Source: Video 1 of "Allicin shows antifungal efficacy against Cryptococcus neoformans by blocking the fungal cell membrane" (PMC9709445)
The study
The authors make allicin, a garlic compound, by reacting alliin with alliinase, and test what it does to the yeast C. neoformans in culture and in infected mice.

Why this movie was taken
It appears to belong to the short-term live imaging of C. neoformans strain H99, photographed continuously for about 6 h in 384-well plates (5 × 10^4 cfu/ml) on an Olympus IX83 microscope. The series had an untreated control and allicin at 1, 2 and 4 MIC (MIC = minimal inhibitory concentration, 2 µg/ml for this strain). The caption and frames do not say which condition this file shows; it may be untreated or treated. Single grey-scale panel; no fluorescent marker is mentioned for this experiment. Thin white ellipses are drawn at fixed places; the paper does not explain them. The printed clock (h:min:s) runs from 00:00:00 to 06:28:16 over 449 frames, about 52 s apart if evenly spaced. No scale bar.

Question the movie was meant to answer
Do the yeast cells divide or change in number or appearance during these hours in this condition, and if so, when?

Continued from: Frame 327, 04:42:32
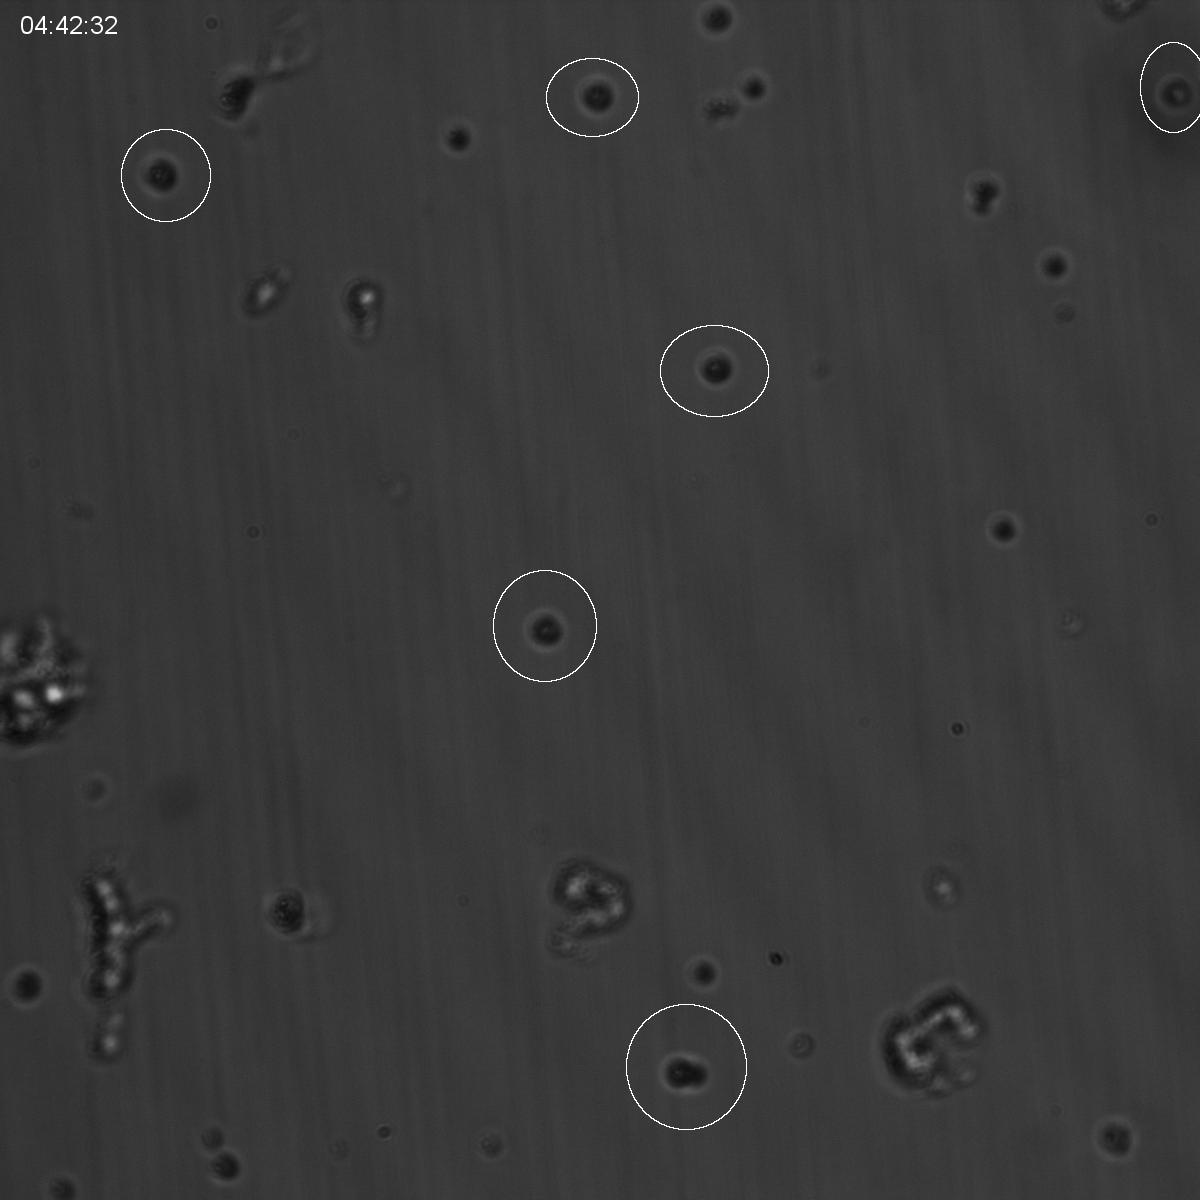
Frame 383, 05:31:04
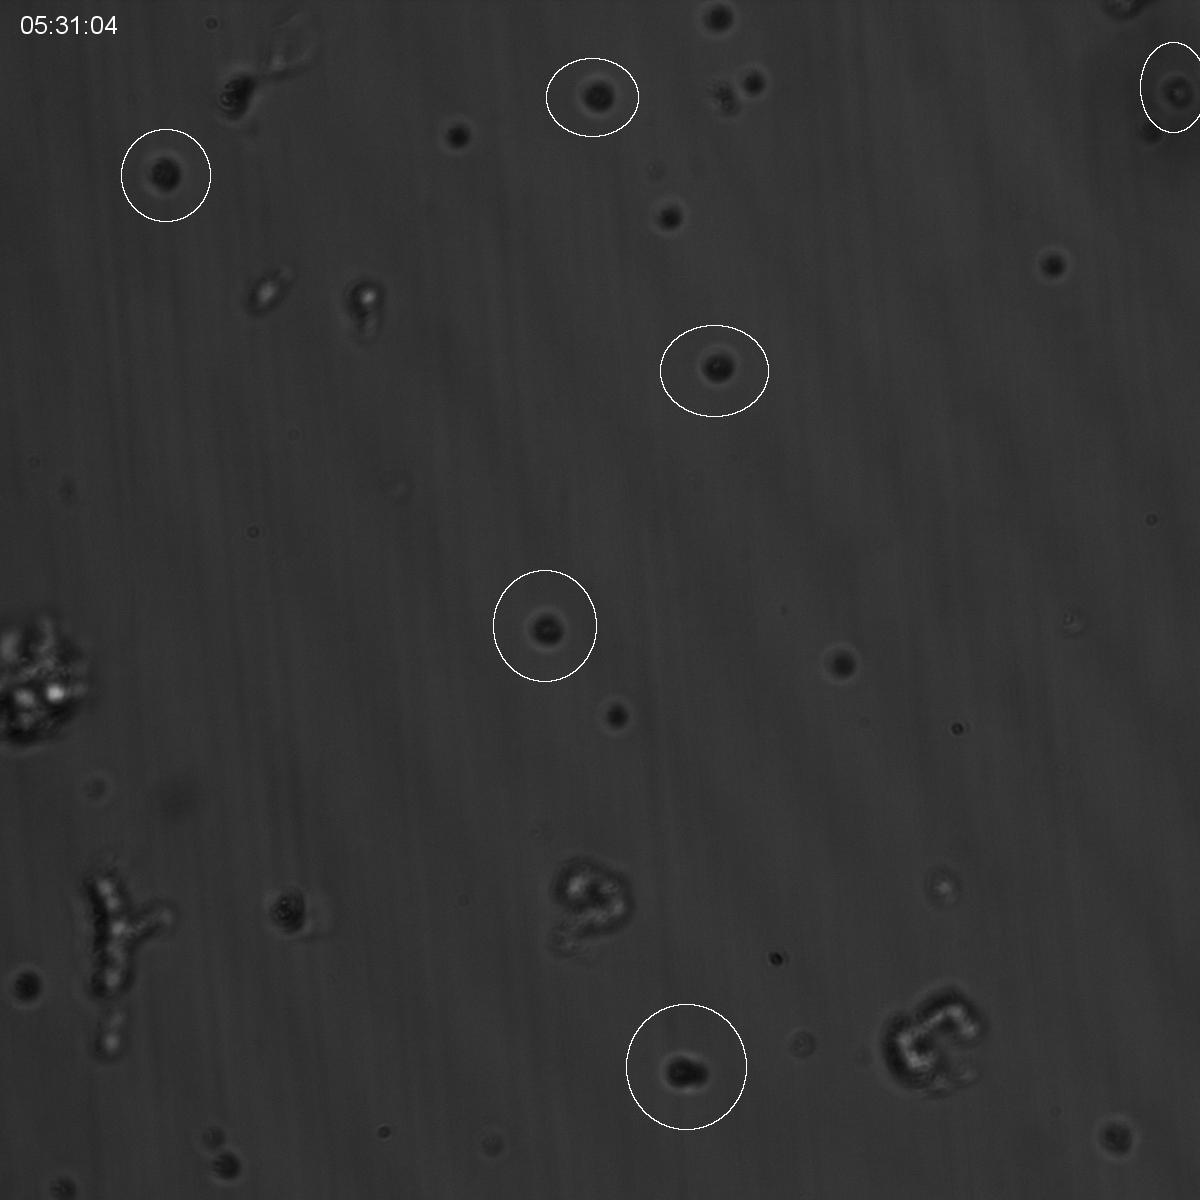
The anchored yeasts have now gone so long without visible budding that growth looks stopped rather than merely slow, though nothing here shows the cell-cycle stage. The central ringed cell has stayed single for about five hours, and the upper-left, middle-right and top ones for over four, some three to four bud-emergence periods at the reported rich-medium pace (PMC5137879). The lowest pair has been joined and in place for over five hours. A healthy bud should have enlarged or separated, so this is a stalled mother and bud or two adhering cells. No cell visibly lyses; viability, and whether allicin or poor conditions is responsible, remain unknown.

The current stays fairly steady, now toward the upper right. The single above the lowest ring crossed the field, passing the long-stationary cell by 5:23, and now seems to lie beside the far upper-right ringed cell. Another slid past the lowest pair, and a third skirted the central mass. The new single between the top and middle-right rings arrived full-sized to the left of the middle-right ring at about 5:28, shot past it by some four diameters in the next 52 s, then slowed to about one. It probably sank out of faster fluid, which fits flow that is slowest at the floor.

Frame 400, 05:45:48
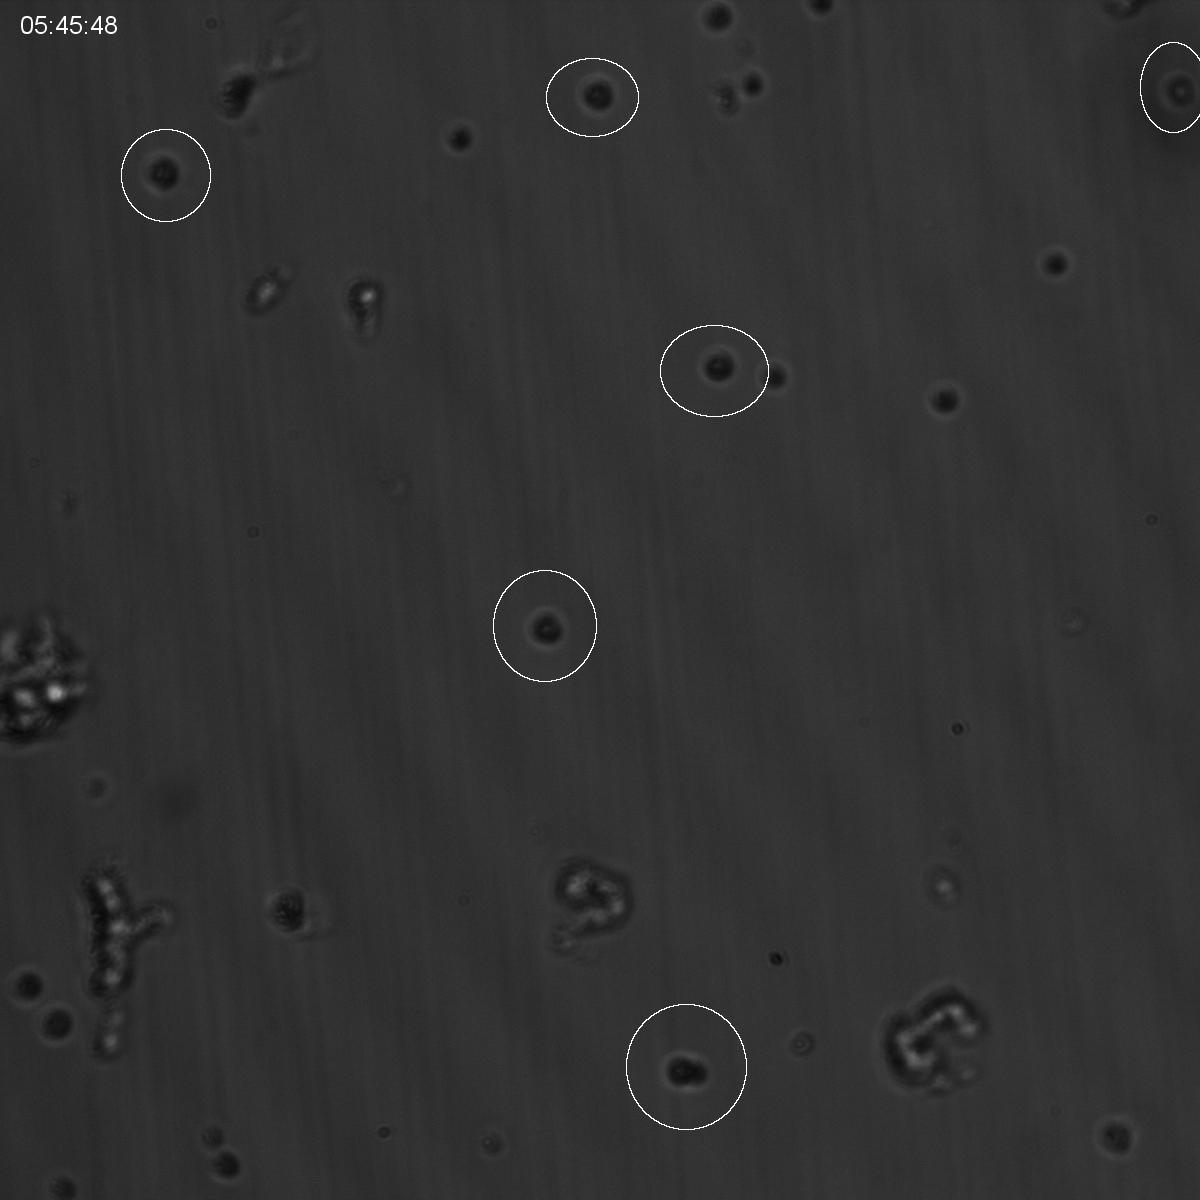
The anchored yeasts still make no visible buds while the current, toward the top and slightly right, carries loose cells past them. The central cell has now been single for over five and a quarter hours and the other three for well over four; the lowest pair is unchanged. This fits arrest, dormancy or lost viability, which the images cannot tell apart.

The cell now touching the edge of the middle-right ring came from below the central ring. It skirted the anchored cell by about 5:43 with little slowing, so it neither budded there nor stuck. The single between the top and middle-right rings drifted to the top edge, confirming it was loose, and the visitor at the far upper-right ring is gone.

At lower left, a cell entered from the edge by 5:36, slowed below a stationary cell, then slid sideways around it. That neighbour probably obstructs it; their closeness is an encounter, not a birth.

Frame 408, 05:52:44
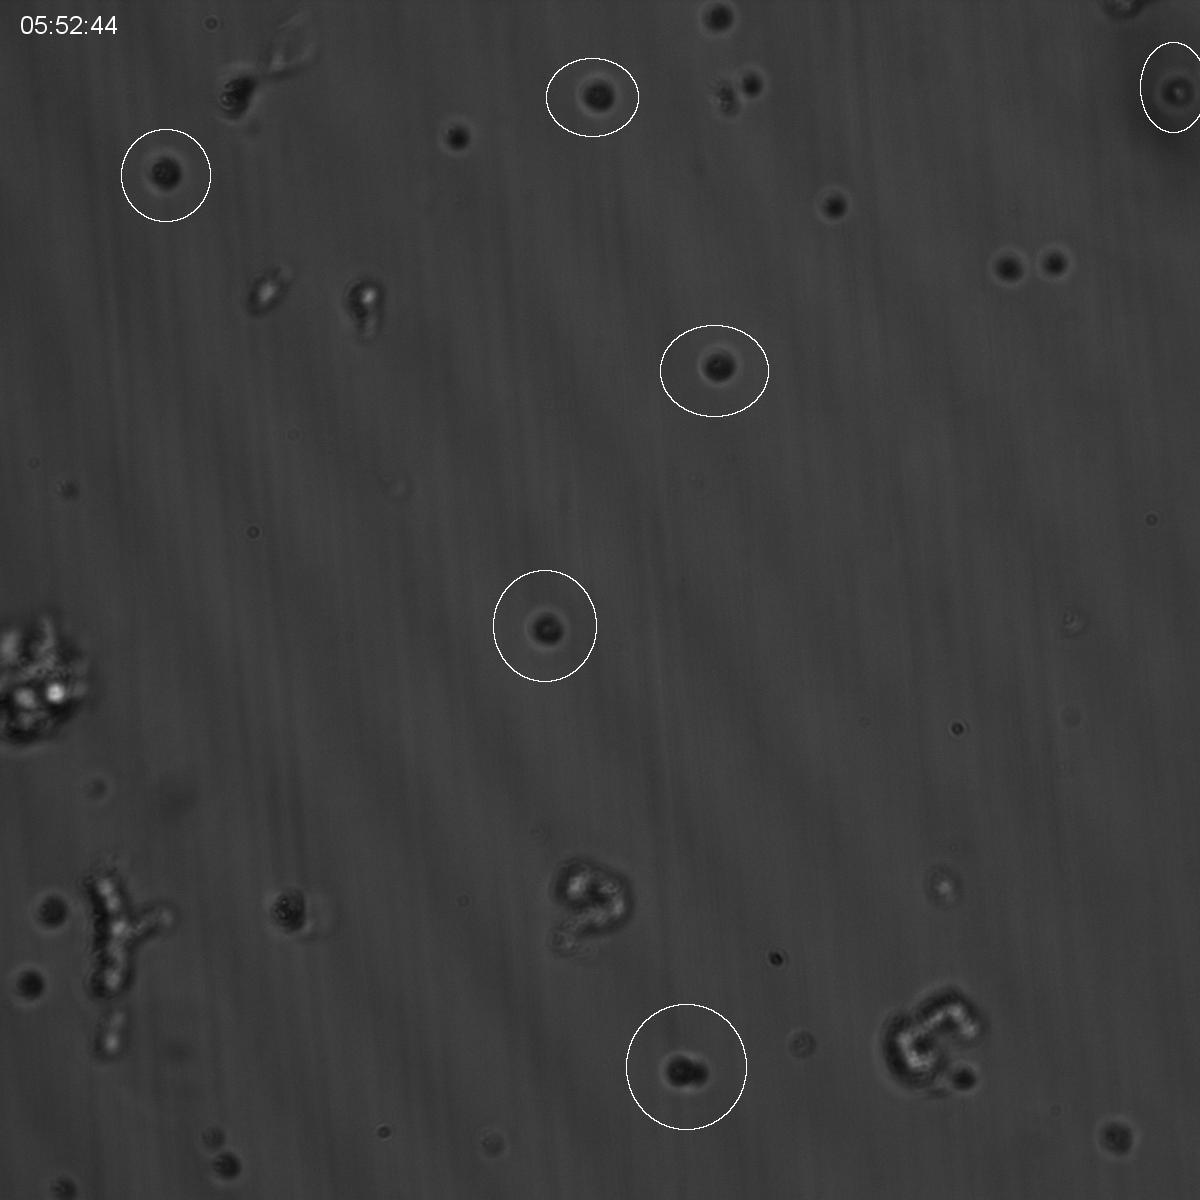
The current still outpaces any reproduction: anchored yeasts show no buds, the central one now single for nearly five and a half hours and the lowest pair still joined. Its clearer notch is within focus variation.

Fast-moving bodies flash in and out of focus. A bright, refractile body beside the central ring at about 5:49 and one seen 52 s later near the top ring, some thirteen cell diameters toward the upper right, may be the same particle; in-focus loose cells mostly managed less than one diameter. If so, it probably rode higher in the fluid, supporting the idea that flow is slowest at the floor. Fainter blurs elsewhere cannot be linked.

At lower left, the obstructed cell squeezed between its stationary neighbour and the branched mass, moving at roughly half its later speed, then drifted free by about 5:52, so contact hindered but did not hold it. The visitor left the middle-right ring. Another single has drifted close to the long-stationary cell, making a false pair, and one from the lower edge now touches the lower-right mass. None was born here; cause of non-growth remains unknown.

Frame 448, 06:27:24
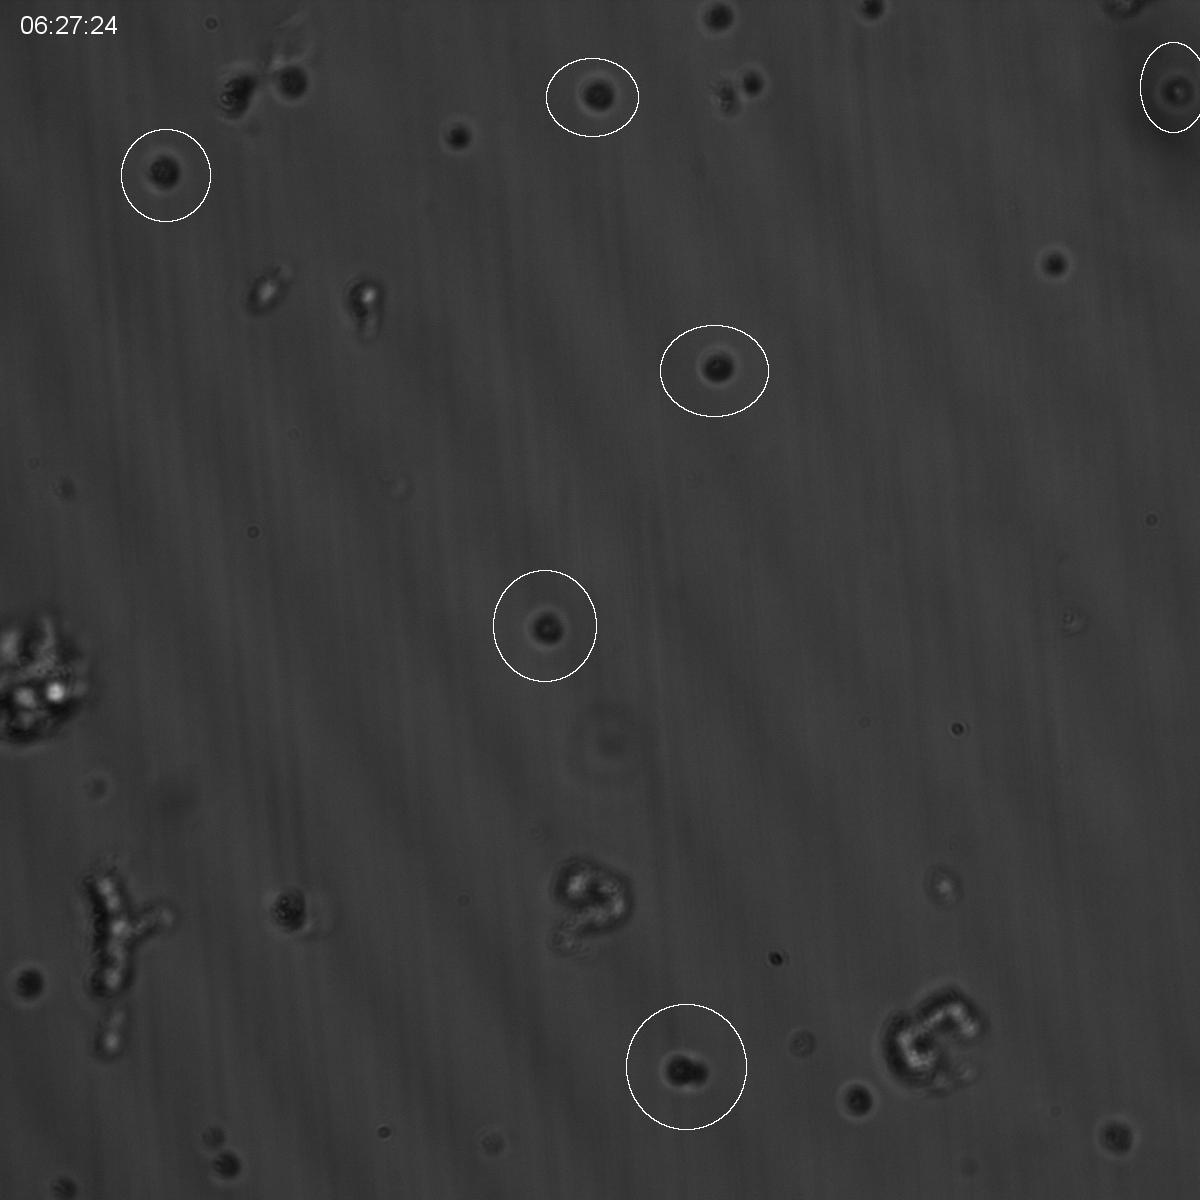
The yeast population ends the recording as it has behaved throughout: attached cells stay unbudded while the current decides who is in view. The central ringed cell has been single for about six hours, the other three for about five or more, and the lowest pair remains joined without clear enlargement. No traceable cell visibly divides or lyses. Arrest, dormancy, lost viability or long lag all still fit; attributing this to allicin would need the known condition and a dividing control.

The cell that squeezed past its lower-left neighbour then moved fairly steadily, about five diameters every six minutes, to the dark body near the top edge, another false pair. That steadiness supports obstruction rather than stickiness as the cause of its earlier slowing. The visitor beside the long-stationary cell left.

One full-sized single probably arrived by sinking. A bright body out of focus beside the middle-right ring at 6:15 was followed 52 s later by a dark, in-focus cell above it, some seven diameters on, which then slowed to about two diameters per step, as expected if it dropped into slower fluid near the floor. The single beside the lower-right mass came up from the lower edge from about 6:23. Neither was a birth.

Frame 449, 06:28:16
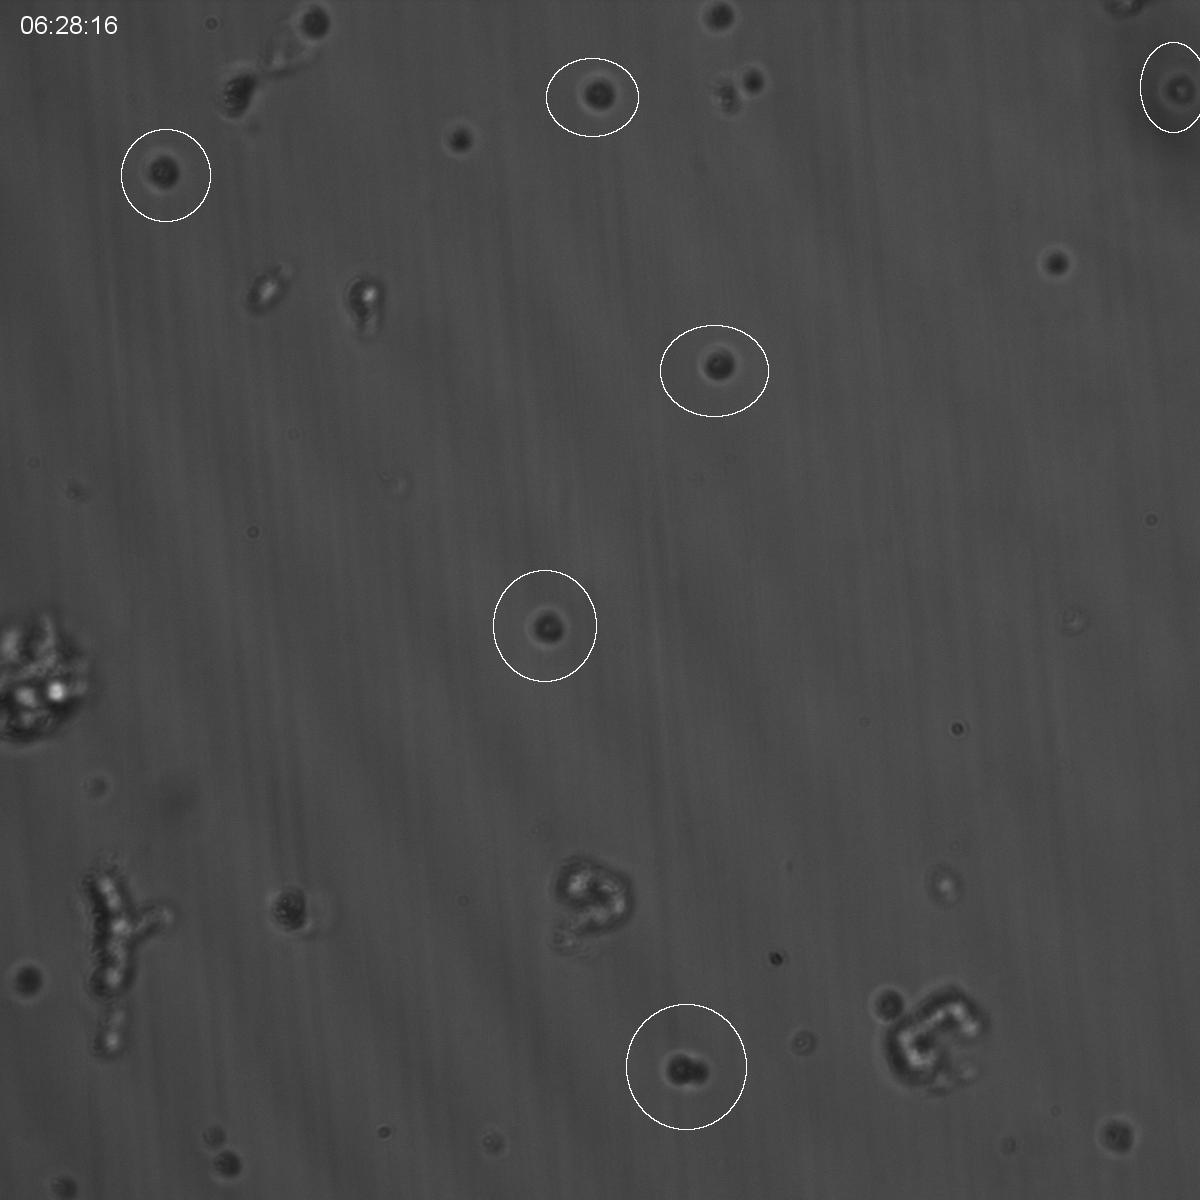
The recording ends with the current still moving loose yeasts past anchored ones, and its last step is unusually fast. The single beside the lower-right mass travelled about three cell diameters up its left flank, and now touches its upper-left edge. The cell beside the dark body near the top edge moved about two diameters away, ending that false pair. Both headed toward the top and slightly right at roughly three times their earlier pace, while the anchored cells stayed put, so a brief surge in the fluid is likely. Brightness and focus also changed in this last image, so a disturbance of the plate or microscope may be behind it.

The upper cell now lies at the far end of the faint looped strand beside the dark body. That strand has been there since the start and shows no clear movement, so the cell probably passed along or over it; nothing shows a tether.

Ringed singles remain unbudded and the lowest pair unchanged. The movie therefore shows no traceable division in about six hours, without revealing why or whether the cells are alive.

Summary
*Cryptococcus* grows by budding, but transport and adhesion, not reproduction, shaped this yeast population. At 00:00:00 about half a dozen round cells were in view. Settling and sideways flow raised this to about twenty by 00:51 and thirty by 01:39. The count later fell as loose cells left view.

A few cells gripped the floor: the central cell by about 0:27, the far upper-right one by 0:48, the middle-right and upper-left ones by 1:06, and the top one by 1:17. Several outside the rings also stayed, such as the one right of the middle-right ring (from about 1:48). Most others drifted, first toward the upper left, then straight toward the top by about 1:40, and later toward the upper right, making false pairs with anchored neighbours. Between 01:53 and 06:28 the anchored cells and lobed masses crept together by less than a diameter, while small dark specks stayed fixed. This slight sample drift supports attachment to one surface.

No anchored single budded visibly. The joined pair in the lowest ellipse neither separated nor clearly enlarged, and no traceable cell lysed.

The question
The movie answers clearly for the cells that could be followed: no traceable division in about six hours. The ringed cells are single at 01:53:32 and still single at 04:17:24, 04:42:32 and 06:28:16, and the lowest pair persists throughout. Every addition that could be traced was an arrival. Cells look darker and their outlines broader (about 1.2 to 1.4 times in area from 02:35 to 06:12), but loose cells broaden too and the masses soften, so this is mostly focus; slight swelling is not excluded.

A companion movie from the same paper (Video 2), with the same 52 s interval and a clock from 01:15 to 06:29, shows what division looks like: many cells carry buds, and ringed cells or pairs become lobed clusters, about two to three times larger in area between 02:32 and 06:18. Division is therefore detectable with this imaging. If both wells shared medium and temperature, poor conditions or a general lag are less likely here, and a growth inhibitor such as allicin is the probable explanation. Neither movie shows its condition, so this remains an inference, and arrest cannot be told from lost viability.

Small hidden buds, and division among drifters after they left, could be missed. The rings also favour cells that stayed.

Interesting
1. Joined cells persist without progress. One drifter carried a small projection for nearly an hour (1:28 to 2:27) without its enlarging, and a two-part body drifted for about 80 minutes (from about 3:31 to 4:51) without separating. With the lowest pair, these could be mothers with stalled buds, or adhering bodies. Lack of growth is fairly certain; stalling is a guess. Staining the bud neck with calcofluor, labelling nuclei and washing into fresh medium would separate arrest, adhesion and death.

2. Adhesion is selective. A few cells held for hours while others touched cells or masses and moved on. Cells may differ in capsule, wall or age, or the floor may have sticky patches. The difference is clear, its cause unknown. Acapsular mutants, capsule antibody staining and coated wells under controlled flow would test this.

3. Loose cells share a heading but not a speed. Weak convection, slowest near the floor, probably explains this: arrivals at about 5:28 and 6:15 moved four to seven diameters in one 52 s step as they came into focus, then slowed to one or two. Inert beads, focal stacks and a sealed, temperature-equilibrated well would test it, and would show how far flow distorts cell counts.

